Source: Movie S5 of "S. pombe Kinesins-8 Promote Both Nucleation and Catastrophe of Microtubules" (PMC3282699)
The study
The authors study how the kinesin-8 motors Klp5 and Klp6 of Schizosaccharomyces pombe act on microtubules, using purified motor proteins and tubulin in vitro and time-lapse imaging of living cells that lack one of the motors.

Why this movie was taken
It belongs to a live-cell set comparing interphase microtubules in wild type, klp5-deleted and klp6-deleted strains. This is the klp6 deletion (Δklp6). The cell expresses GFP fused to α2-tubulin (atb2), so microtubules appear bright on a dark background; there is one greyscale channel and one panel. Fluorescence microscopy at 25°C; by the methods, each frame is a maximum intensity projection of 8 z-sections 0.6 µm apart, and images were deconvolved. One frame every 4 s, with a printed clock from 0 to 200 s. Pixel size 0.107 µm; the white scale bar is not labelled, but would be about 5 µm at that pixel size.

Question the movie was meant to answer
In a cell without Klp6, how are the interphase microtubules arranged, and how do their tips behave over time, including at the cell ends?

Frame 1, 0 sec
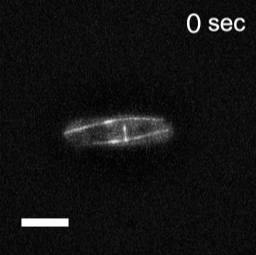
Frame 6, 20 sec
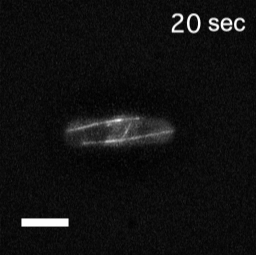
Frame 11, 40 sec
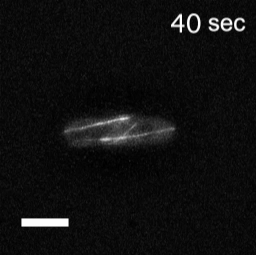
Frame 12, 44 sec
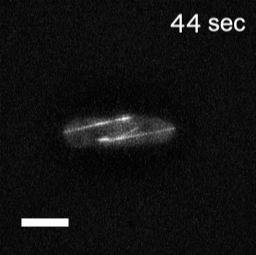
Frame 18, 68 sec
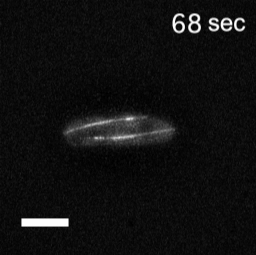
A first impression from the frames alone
The short transverse rod rotates steadily through the perpendicular while the two bundles slide in opposite directions. Seen: at 0 s the rod's free tip leans slightly toward the end occupied by the upper bundle. By 4-8 s it has passed upright, and it then leans progressively the other way, turning very roughly 55-65 degrees in 44 s. Over the same time the upper bundle's bright overlap moves away from its occupied end, and the lower bundle's bright segment moves away from the opposite end, so the two bundles shear past each other in the same sense as the rod turns. By eye, the combined displacement across the gap would give a rotation of similar size. Known: crosslinkers such as Ase1 zipper a microtubule from an acute angle; zippering alone does not readily explain passing through 90 degrees first. Inference: each plus end pushes off its own cell end, and the off-axis pair acts as a couple that turns the rod, either because it links both bundles or because it lies on a nucleus that is turning. Zippering would then finish the alignment. The notes treat the rotation as zippering or passive pivoting.

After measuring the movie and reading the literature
Short microtubule rod swings into a neighbouring bundle
In one yeast cell lacking a motor protein, a short microtubule rod swings by about 54 degrees in 40 s and then merges with a neighbouring bundle while two long bundles slide past each other, but the timing of the two movements does not match closely, and two rods in other strains turn while the nearby bundle stays almost still.

The proposed cause first: that opposed pushing by two bundles turns the rod cannot be tested directly here, because there is no nuclear marker and no way to block the sliding. The test that could be run, frame-by-frame timing, came out against it.

The movements are real in this one cell. A short rod crossing between two long interphase bundles turns from -7 to 47 degrees in 40 s, then merges with the lower bundle; a second method agrees and recovers synthetic rods. The upper overlap moves 1.5 um one way and the lower bright segment 0.8 um the other. The total shear would give a rotation of about the right size, which is the best evidence for a link.

Two parts of the argument fail. Zippering was doubted because the rod passes 90 degrees, but that is against the picture. The lower bundle slopes by about 12 degrees, so the projected angle to the arm it joined began at about 85 degrees and only closed. And the rod made over half its turn in the first 12 s, with under a quarter of the shear done, then slowed as the shear sped up. Increments are anticorrelated. Eleven points in one cell speak against a rigid link, not a loose one.

Other strains show that opposed sliding is not needed. A wild-type rod turned 34 degrees in 24 s while the overlap moved under 1 px; when the overlap later moved 11 px, the rod turned 4 degrees. A klp5-deleted rod turned 36 degrees beside an overlap fixed within 2-3 px. Turning thus occurs in 3 of 4 tracked rods and is not specific to Klp6 loss. The fourth, in another klp6-deleted cell, held its angle for 22 frames, so pivoting is common here but not general. My earlier claim of two wild-type rods turning in opposite senses did not survive tracking and is withdrawn.

The best reading is ordinary: a short microtubule pivots on a flexible base and is captured by the lower bundle. It leaves the fast start unexplained, and a depth-tilted rod or partly turning nucleus could contribute. Pivoting followed by alignment is documented for mitotic microtubules in this yeast; nucleation on existing interphase microtubules, Ase1 bundling and Klp2 sliding are established, as is pushing from cell ends. The paper uses these movies for end-dwell times (Figure 7) and does not describe the rod in the passages read. What remains new is one measured angle series. Three-dimensional imaging with a nuclear-envelope or pole-body marker would decide between the readings.

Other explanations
1) Rod turned by opposed end-pushing because it links both bundles: right sense, right total size, level correlation 0.91. Against: mistimed increments; after about frame 8 the shortened upper bundle ends short of the rod tip, so no link is visible; rods turn beside a still overlap in 2 of 2 other turning cases, though neither has a resolved opposed pair, so these show that shear is not needed, not that it has no effect. About 0.08.
2) Nucleus turning with the rod on it: sense fits, bundles are attached to the envelope, total size fits. Against: same mistiming. No nuclear marker, so untested. About 0.2.
3) Mainly a change of projected angle of a rod tilted in depth: only maximum projections exist and rod contrast falls from 68 to about 28. Not excluded. About 0.12.

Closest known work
Nearest opened: PMC6533735. Same: fission yeast microtubules pivot, meet obliquely and rotate into alignment. Differs: mitosis, pole bodies, kinesin-5. PMC2996303 (opened): interphase microtubules nucleate on existing ones, are bundled by Ase1 and slid by Klp2; no angle time course in the passages read. PMC6829894 (opened) and PMC8015250 (opened): end-pushing moves the interphase nucleus along the cell axis; no couple-driven turning in the passages read. PMC2989437 (opened): interphase nucleation sites on pole body, nuclear envelope and microtubules. Left as new: only an interphase angle time course for one rod. Searches aimed at nuclear rotation returned no report of couple-driven turning.

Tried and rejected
Tight shear-rotation link. Drift and repeated frames. First rod tracker, unreliable from frame 9. Obtuse-start argument against zippering. Withdrawn from my first version: a second wild-type rod turning the opposite way; the tracker ran to its angle limits at most frames and did not resolve it. Wild-type frames 13-16 scatter by up to 18 deg, and the overlap edges there were too unstable to use.

